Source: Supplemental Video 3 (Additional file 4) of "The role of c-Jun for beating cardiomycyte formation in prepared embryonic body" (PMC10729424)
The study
The authors delete the c-Jun gene in mouse embryonic stem cells with CRISPR-Cas9, form embryoid bodies (cell aggregates) in hanging drops of differentiation medium without added small molecules, and test what c-Jun does in early cardiac differentiation.

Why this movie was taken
It belongs to a co-culture experiment in which c-Jun-knockout cells, stably carrying the red fluorescent protein mCherry, are mixed with unlabelled wild-type cells in different proportions. According to the caption, this embryoid body was made from knockout and wild-type cells at a 7/3 ratio and filmed on day 6 of differentiation. mCherry would mark the knockout cells, but the first and last frames look like transmitted light with no red signal visible. Single panel. The blue cross and circle appear to be a software overlay, not part of the sample. Frame interval, duration and scale are not given.

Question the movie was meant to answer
Does this mixed embryoid body show any contractile activity at day 6 and, if so, where and with what rhythm?

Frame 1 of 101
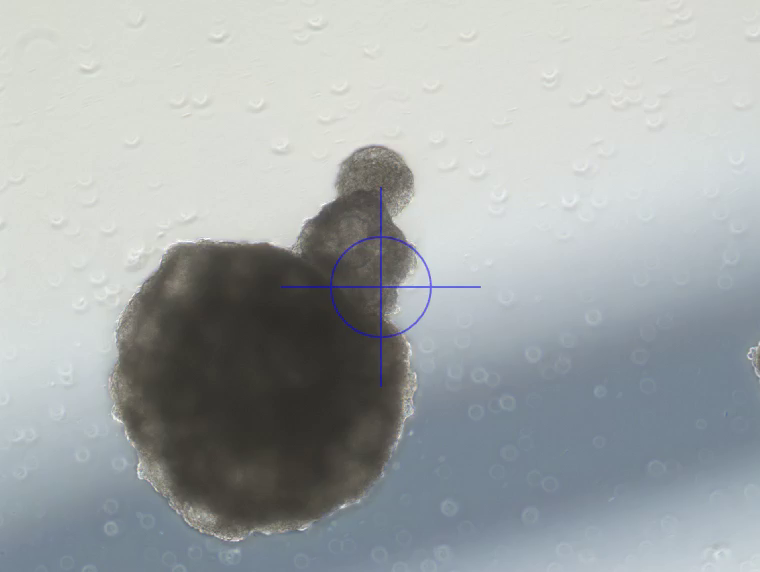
This embryoid body is a mixed aggregate of mouse embryonic stem cells, seeded at seven c-Jun-knockout cells to three wild-type. As such aggregates differentiate, some cells become mesoderm and then cardiomyocytes; in other mouse embryoid bodies, beating often starts around days 6 to 8. Pacemaker-like cells depolarise spontaneously, gap junctions pass the excitation on, and each calcium rise makes actin and myosin in young sarcomeres shorten, tugging on neighbouring tissue. The experiment asks whether this mixture forms tissue that contracts by day 6. Without visible mCherry, no region can be assigned to either genotype.

The aggregate has grown into a large, compact body, so thick that little light passes through its core, with small cells or blebs loosening from its rough rim. A smaller lobe joins it at one side and carries a smoother, more translucent cap. The lobe's paler rounded patches could be cavities or simply thinner tissue, and the cap may be a cyst-like outgrowth or a small fused aggregate. These thinner parts would reveal a twitch most easily, whereas contraction deep in the core could stay hidden. One still cannot distinguish rest from mid-beat, so this outline serves only as the reference for later shortening and relaxation.

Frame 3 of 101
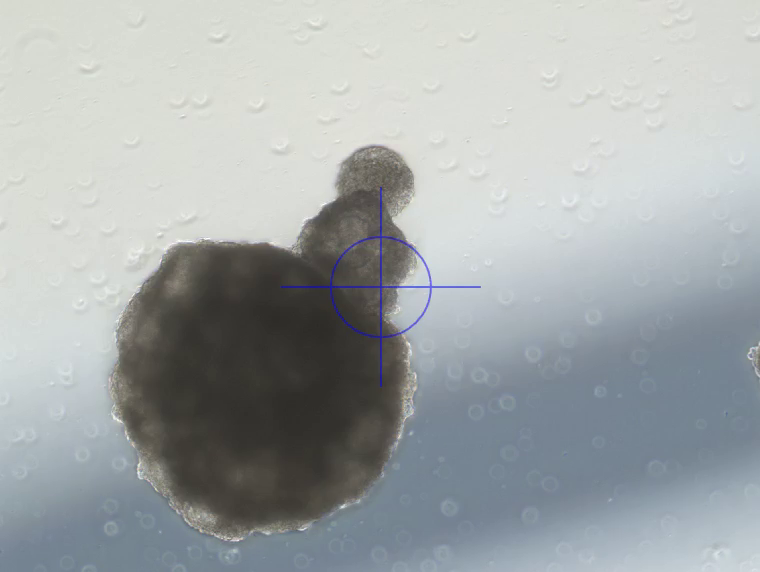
The aggregate makes no contraction that I can resolve over these three frames: the core's rim, the lobe and the translucent cap all keep their outlines, and the lobe's paler patches hold their spacing. Any difference at the edge of the lobe or cap is too slight to count as shortening.

This stillness does not yet separate tissue without working cardiomyocytes from tissue resting between beats. In young cardiomyocytes, calcium is pumped back into stores or out of the cell after each beat, and the sarcomeres stay relaxed until pacemaker-like cells reach threshold again. Because the frame interval is unknown, three frames may cover only part of one such pause. The small specks shifting in the surrounding medium are probably debris carried by fluid, and they say nothing about contraction in the aggregate.

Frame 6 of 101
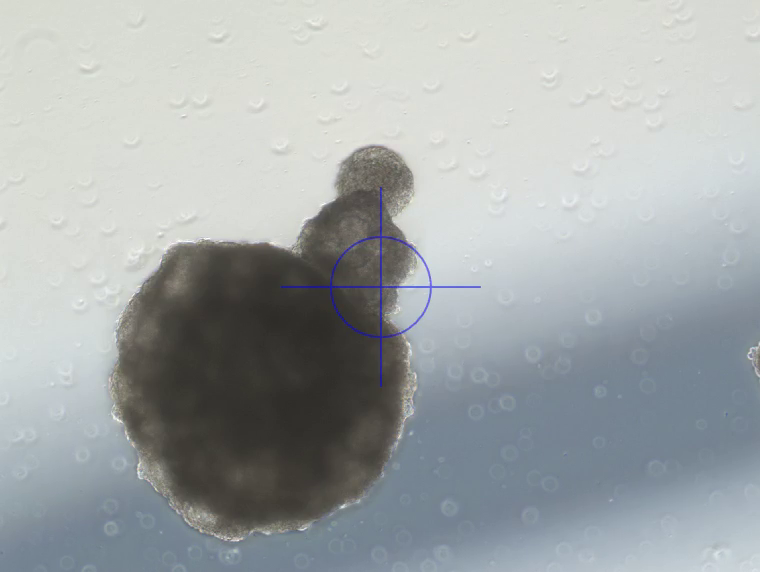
The lobe may be starting to contract just as this interval ends. Through frame 5 the translucent cap keeps its place on the neck, but at frame 6 it steps toward the core's side by roughly half a percent of its own width, and the upper lobe shifts the same way. The step is small, yet clearly larger than the jitter of the cap before it. The notch, the core's rim and the surrounding field do not move with it.

The neck and notch are useful places to watch. Cardiomyocytes shortening in the lobe would pull on the narrow neck and swing the cap, because a small bend at the base becomes a larger sweep at the tip. A single step cannot yet be told from passive settling; a larger excursion followed by a return would favour contraction. The core gives no sign of a strong, coordinated beat. Nor can the movement be attributed to either genotype.

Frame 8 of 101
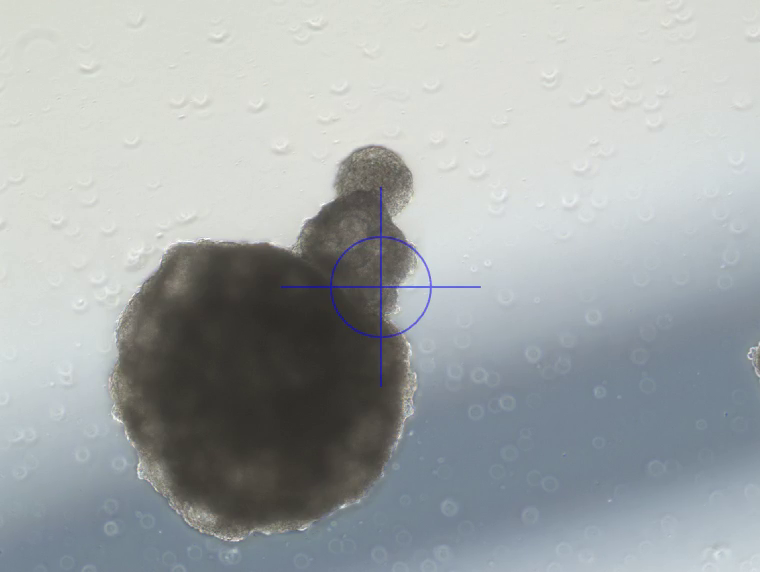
The lobe contracts, pulling the cap on its neck toward the core's side. The movement that began at frame 6 grows at frame 7 and peaks at frame 8, when the cap has moved by nearly two percent of its own width, dozens of times its jitter at rest. The lobe's upper part moves with it by about a third as much, and its far flank is drawn up and inward, while the notch, the core's rim and the nearby field stay put.

A small group of cardiomyocytes shortening in the upper lobe or neck would produce this: the lobe bends at its narrow end and the passive cap is carried along, magnifying the bend. The paler patch near the lobe's top shifts and changes texture as part of the same movement, probably because it tilts through the focal plane. The core takes no visible part, so the force is local. The rapid rise over two or three frames suits a muscle twitch better than slow settling, but the return and a repeat are needed to call it a beat.

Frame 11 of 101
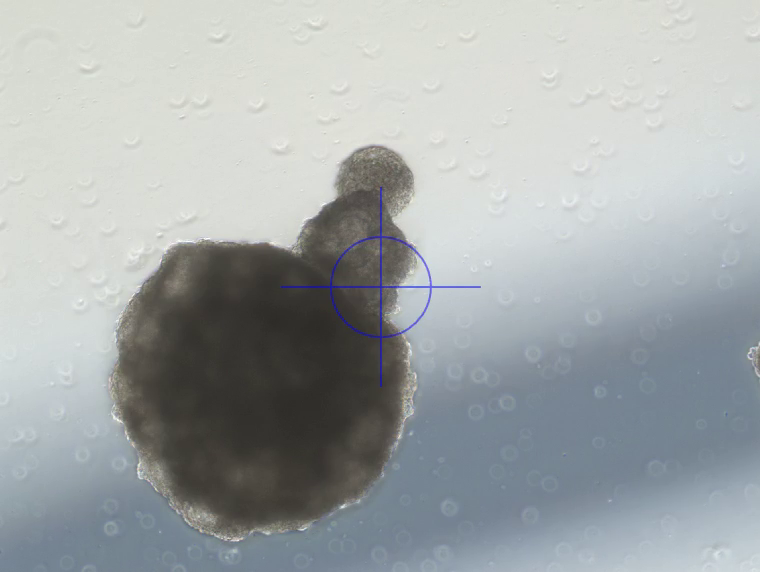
The lobe relaxes, and the cap swings back after its pull. From frame 8 the cap returns step by step, and by frame 11 it has recovered about two thirds of the displacement; the lobe's upper part and its far flank move back with it. The core's rim, the notch and the surrounding field stay in place, so drift of the whole aggregate is excluded.

If cardiomyocytes are responsible, falling calcium would release their myosin from actin, and the stretched neck would recoil elastically and carry the passive cap back; calcium is not imaged here. The return makes one-way settling an unlikely explanation for frame 8. Its slower pace than the pull is also what cardiac muscle shows, since active shortening is usually quicker than relaxation. Fluid rocking the cap is less likely, because the upper lobe itself bends and nearby specks do not swing with it. One excursion gives no rhythm. The core shows no contraction, and the genotype of the active cells remains unknown.

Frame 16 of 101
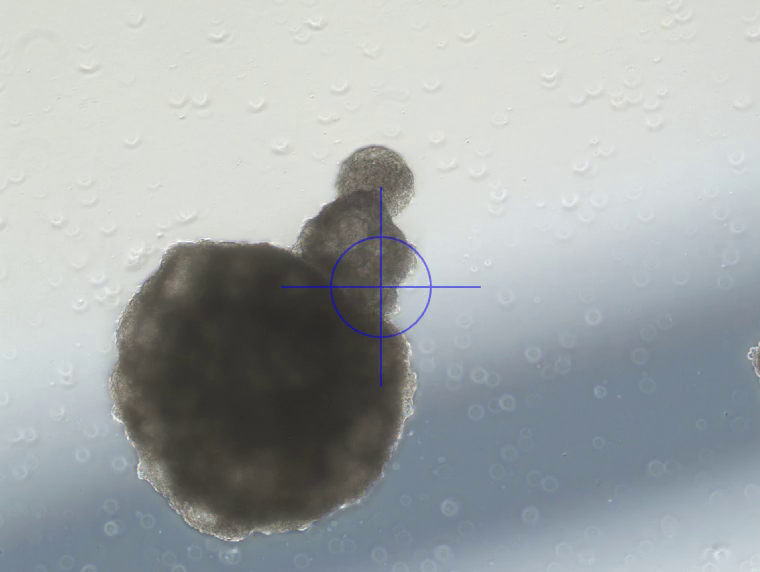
The lobe finishes relaxing and then rests. The cap completes its return by about frame 13 and holds its position on the neck to frame 16, while the notch keeps its opening and the cells along the core's rim keep their spacing.

The quiet that follows is what the pause between beats would look like: sarcomeres relaxed, calcium back in stores or out of the cells, and pacemaker-like cells drifting slowly toward threshold. The whole excursion, from first movement at frame 6 to near-complete return, lasted about seven frames, and no second pull has come in the few frames since. A longer or irregular pause remains possible, and without the frame interval neither the twitch nor the rest can be given in seconds. So far the movie shows one clear contraction and relaxation in the lobe, but no rhythm.

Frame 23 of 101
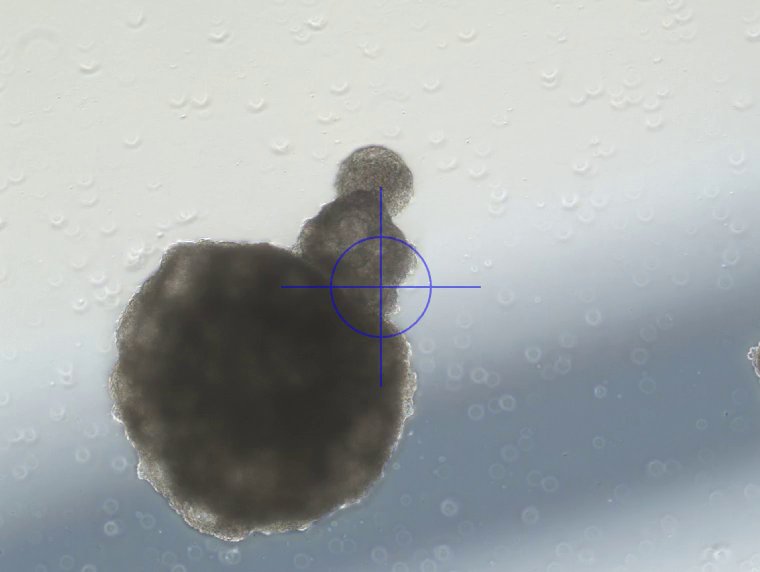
The lobe contracts a second time. The cap rests through frame 21, starts moving at frame 22 and by frame 23 has made about three quarters of its swing toward the core's side. The upper lobe bends with it, while the core's rim, the notch and the surrounding field hold still.

The movement has the same direction, the same parts moving and much the same fast rise as the first pull, as expected when one group of cardiomyocytes shortens again and carries the passive cap along. Random rocking by fluid would be unlikely to reproduce this. The two onsets lie about 16 frames apart; one interval cannot establish a rhythm, although the still tissue between them fits pacemaker-like cells taking time to drift back to threshold. The pull may still be deepening at frame 23, and relaxation has yet to follow. The bulky core shows no contraction.

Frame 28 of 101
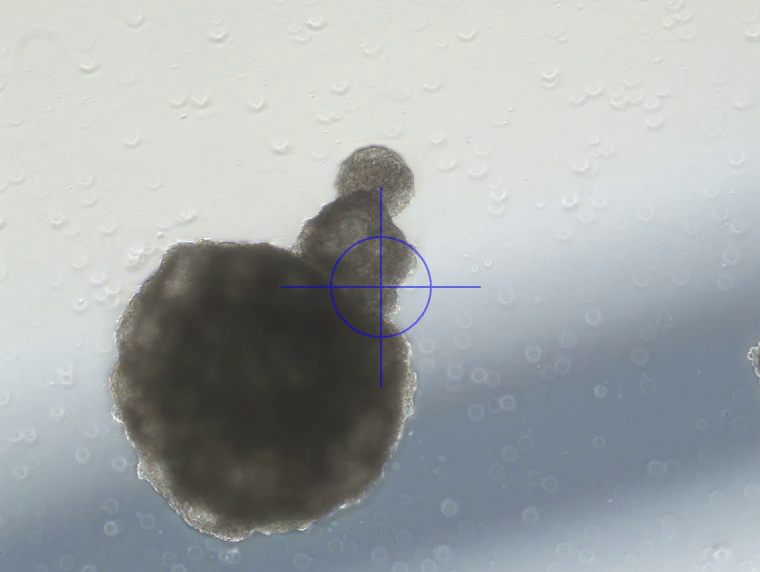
The lobe reaches the peak of its second contraction and then relaxes. The cap goes on moving toward the core's side until frame 25, starts back at frame 26 and is almost home by frame 28. The upper lobe and the neck follow the same course, while the core's rim and the surrounding field stay still.

This repeats the first cycle in direction, size and order, so beating by a cluster of cardiomyocytes in the upper lobe or neck is now the best explanation. As they clear calcium and their myosin lets go of actin, the stretched tissue would spring back and carry the cap with it. Each twitch moves the cap by only about 1.5 percent of its width, so the force is small or acts on a stiff surround, but it is well above the jitter of the resting cap. A third pull near frame 38 would support a regular rhythm of about 16 frames; two cannot. The core still shows no contraction.

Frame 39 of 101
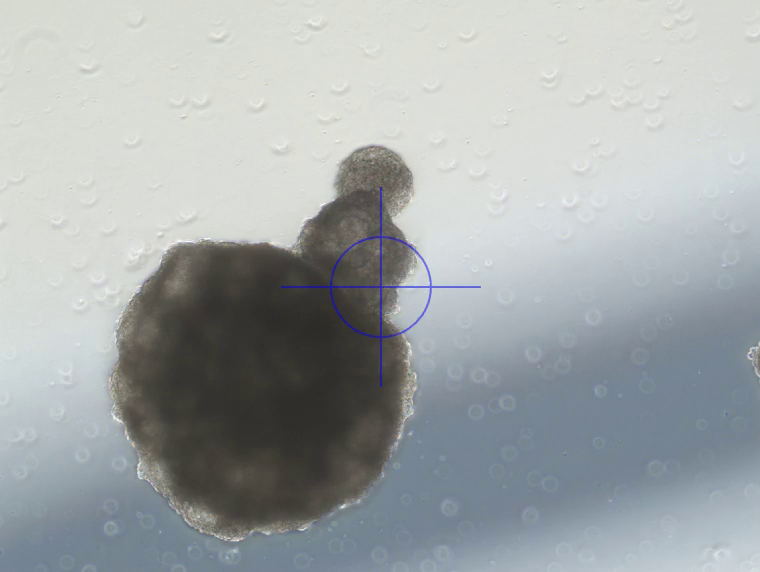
A group of cardiomyocytes in the upper lobe or neck is beating. After resting from about frame 29 to 37, the cap begins its third swing toward the core's side at frame 38, as expected, and is close to full displacement by frame 39. The upper lobe bends with it, and the core's rim and surroundings stay still.

A long quiet period followed by a shift within two frames fits pacemaker-like cells drifting slowly to threshold, then triggering a quick calcium rise and sarcomere shortening. Fluid rocking the cap would be unlikely to repeat this movement on time, and it would not bend the lobe while leaving nearby specks unmoved.

The three onsets, near frames 6, 22 and 38, give two intervals of about 16 frames, so the rhythm is regular so far, though the rate in seconds is unknown. Cardiomyocyte identity is inferred from the movement, not from a marker. This relaxation is still to come, and neither contraction in the core nor the beating cells' genotype can be seen.

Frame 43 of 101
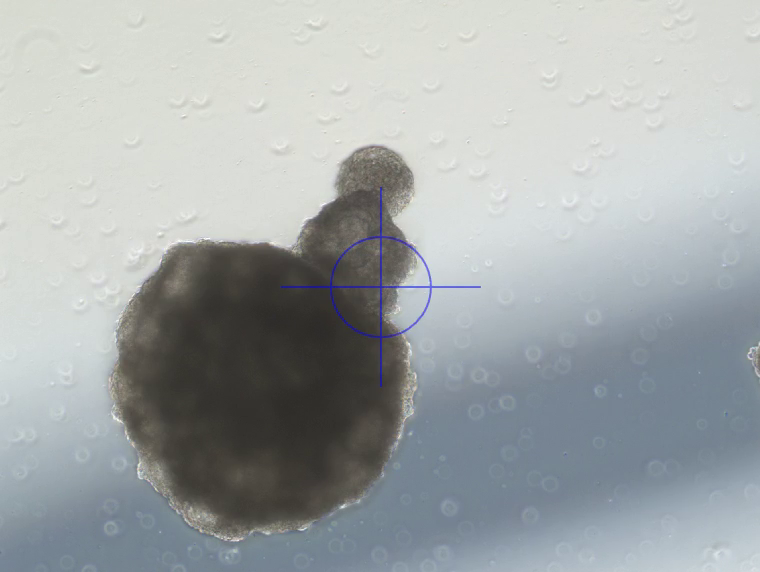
The beating cells in the upper lobe or neck relax, completing the third cycle. The cap stays close to its full displacement through frame 41, begins to return at frame 42 and by frame 43 has recovered about three quarters of it, with the upper lobe following and the core's rim and surroundings still. The pull thus rises within about two frames, holds for about three and falls over a few more, leaving a much longer rest.

Such a cycle fits calcium being cleared from the cells, myosin detaching and the stretched tissue recoiling, though calcium is not imaged here. The cap's displacement is the clearest readout, because it sits at the free end of the bending lobe; the paler patch moves less, and its texture is harder to read. Another pull near frames 54–55 would further support the roughly 16-frame rhythm.

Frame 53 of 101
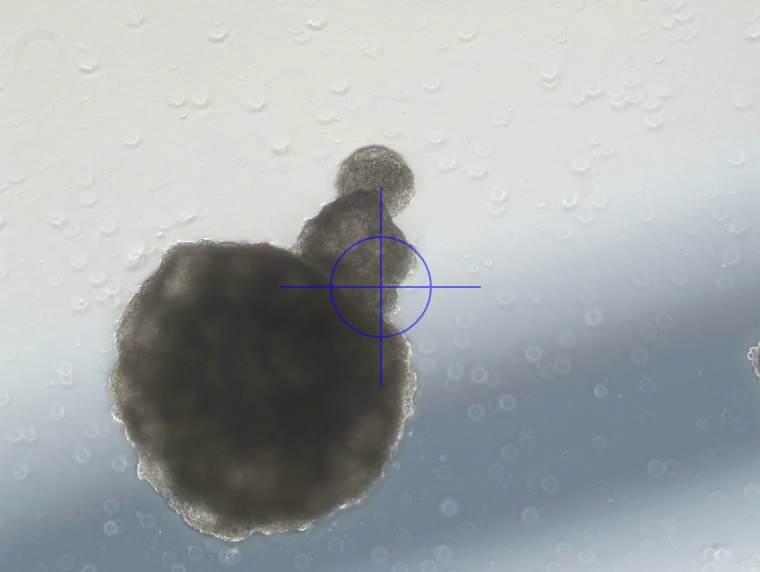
The beating cells in the lobe rest between contractions. The cap completes its return by about frame 45 and then keeps its place on the neck to frame 53, while the lobe, the notch and the core's rim hold their shape.

After three similar twitches, this quiet stretch is most simply the pause of the cycle, with sarcomeres relaxed while pacemaker-like cells drift toward threshold. Cells rest for most of each cycle here, about three quarters of it, so contraction is brief compared with recovery. The next pull, expected near frames 54–55 if the interval stays at 16 frames, is not yet due. The core also stays still throughout, so the activity remains confined to the lobe, and no excitation reaching core tissue produces visible movement.

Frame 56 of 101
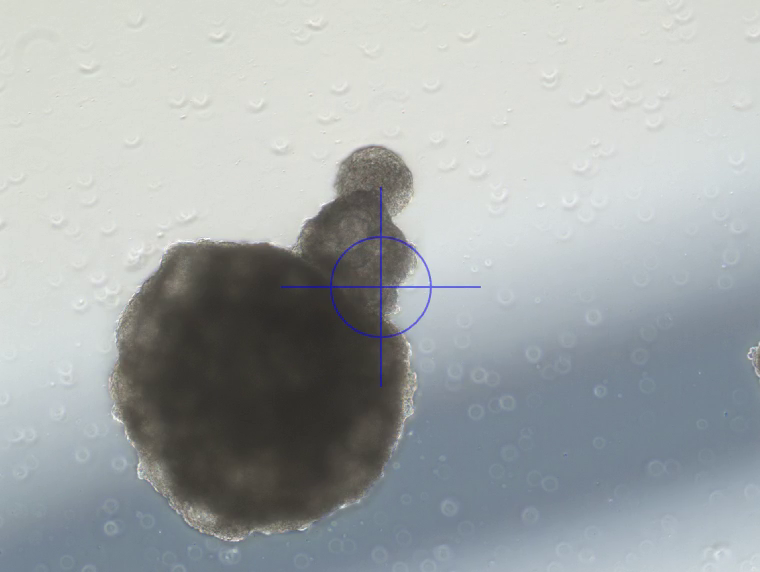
The beating cells in the lobe contract for the fourth time. The cap rests through frame 55, then at frame 56 stands at its full displacement toward the core's side, having moved within a single frame. The upper lobe bends with it, while the core's rim, the notch and the surroundings hold still.

The pull comes a frame or two later than a strict 16-frame rhythm would give: the intervals between onsets are now about 16, 16 and 17 frames. Modest variation like this would be expected if immature pacemaker-like cells reach threshold at slightly different times from beat to beat, and one-frame timing uncertainty accounts for part of it. The size of the swing is close to that of the earlier pulls, so the same group of cells is probably shortening by a similar amount each time. Its return has not been seen yet. The core shows no contraction.

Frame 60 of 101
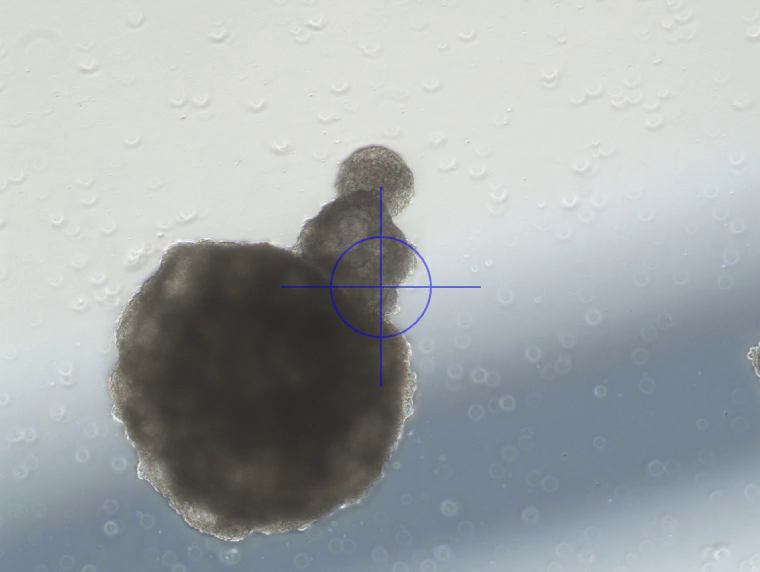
The beating cells in the upper lobe or neck relax, ending the fourth contraction. The cap holds its full displacement through frame 58, begins to return at frame 59 and by frame 60 has recovered about three fifths of the way, while the core's rim, the notch and the surroundings stay still. The upper lobe and its far flank follow the same course.

The pull reached full size in one frame, but the return is spread over several, and a much longer rest follows each beat. In young cardiomyocytes this asymmetry is expected: shortening follows a quick calcium rise, calcium is cleared more slowly, and pacemaker-like cells then drift back to threshold. Four out-and-back swings of similar size at intervals of roughly 16–17 frames make passive rocking of the cap very unlikely. If the rhythm holds, the next pull should come near frames 72–73. The core shows no contraction.

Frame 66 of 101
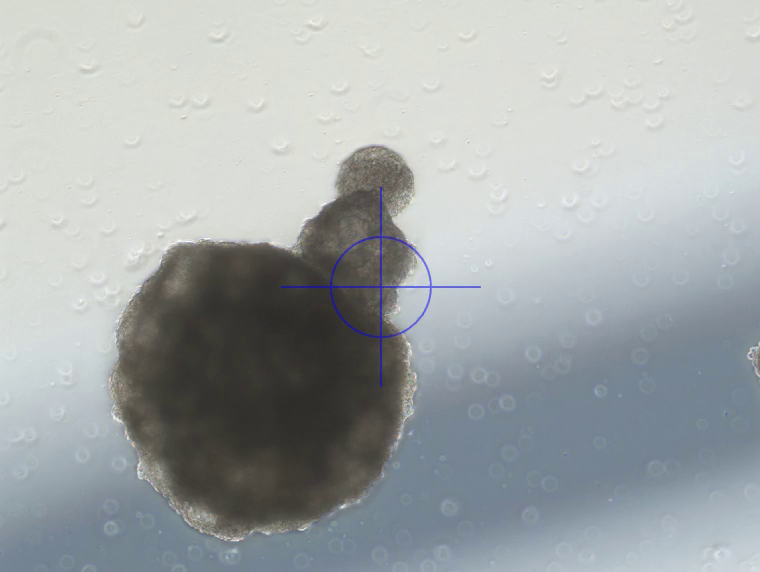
The beating cells in the lobe finish relaxing and rest again. The cap completes the last part of its return by about frame 62 and then stays in place to frame 66, while its neck, the notch and the core's rim keep their shape.

This stillness falls where the rhythm places its rest, when sarcomeres would be relaxed and pacemaker-like cells drifting back toward threshold. The cap comes back to nearly the same position after every beat, so the twitches leave no lasting change in the lobe: the tissue between and around the muscle cells stretches and recoils elastically. The next test is whether the cap moves toward the core's side near frames 72–73. The core remains without visible contraction.

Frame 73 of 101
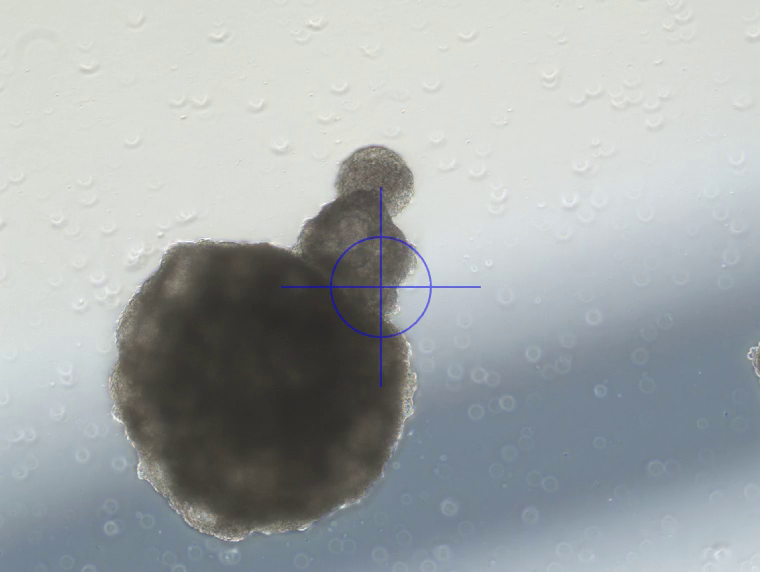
The beating cells in the lobe start a fifth contraction, when expected. The cap rests through frame 72, and at frame 73 it has made a little over a third of its usual swing toward the core's side, with the upper lobe beginning to bend in the same direction. The core's rim, the notch and the surroundings hold still.

The onset follows the last by about 17–18 frames, as would fit pacemaker-like cells returning to threshold at a fairly steady, perhaps slightly slower rate. Because only the first step is visible at frame 73, the pull looks small here; its full size and its return are still to come. Cap, neck and upper lobe start together within one frame, so the movie does not resolve a wave of excitation travelling along the lobe. The core shows no contraction.

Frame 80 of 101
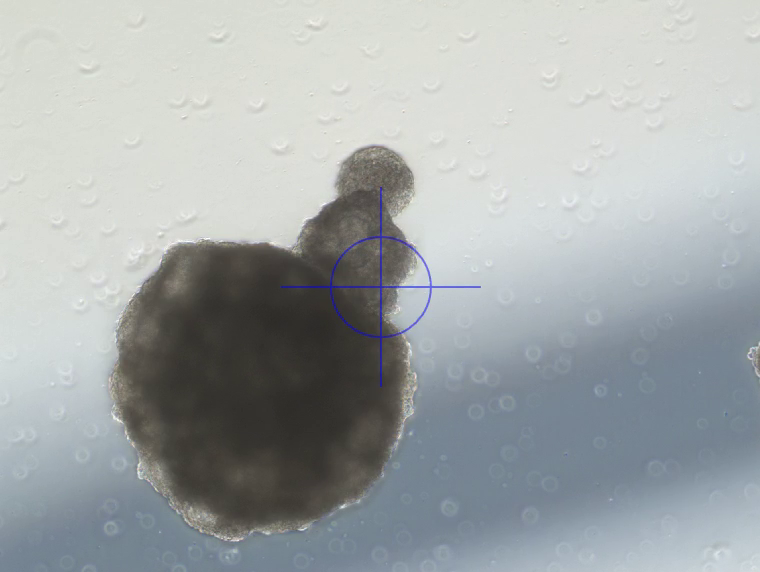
The beating cells in the upper lobe or neck complete their fifth contraction and relax. The cap goes on from its first step at frame 73 to full displacement at frames 74–76, swings back sharply at frame 77 and is home by frame 78, where it stays to frame 80. The core's rim, the notch and the surroundings hold still.

The swing is as large as in the earlier beats, so neither fatigue nor recruitment of more muscle is evident. The return is a little quicker than before, most of it within two frames, and the quiet that follows fits sarcomeres staying relaxed while pacemaker-like cells drift back to threshold. Five out-and-back swings of similar size, at intervals of roughly 16–18 frames, establish regular local beating. A further pull would be due near frames 90–91. The core shows no contraction.

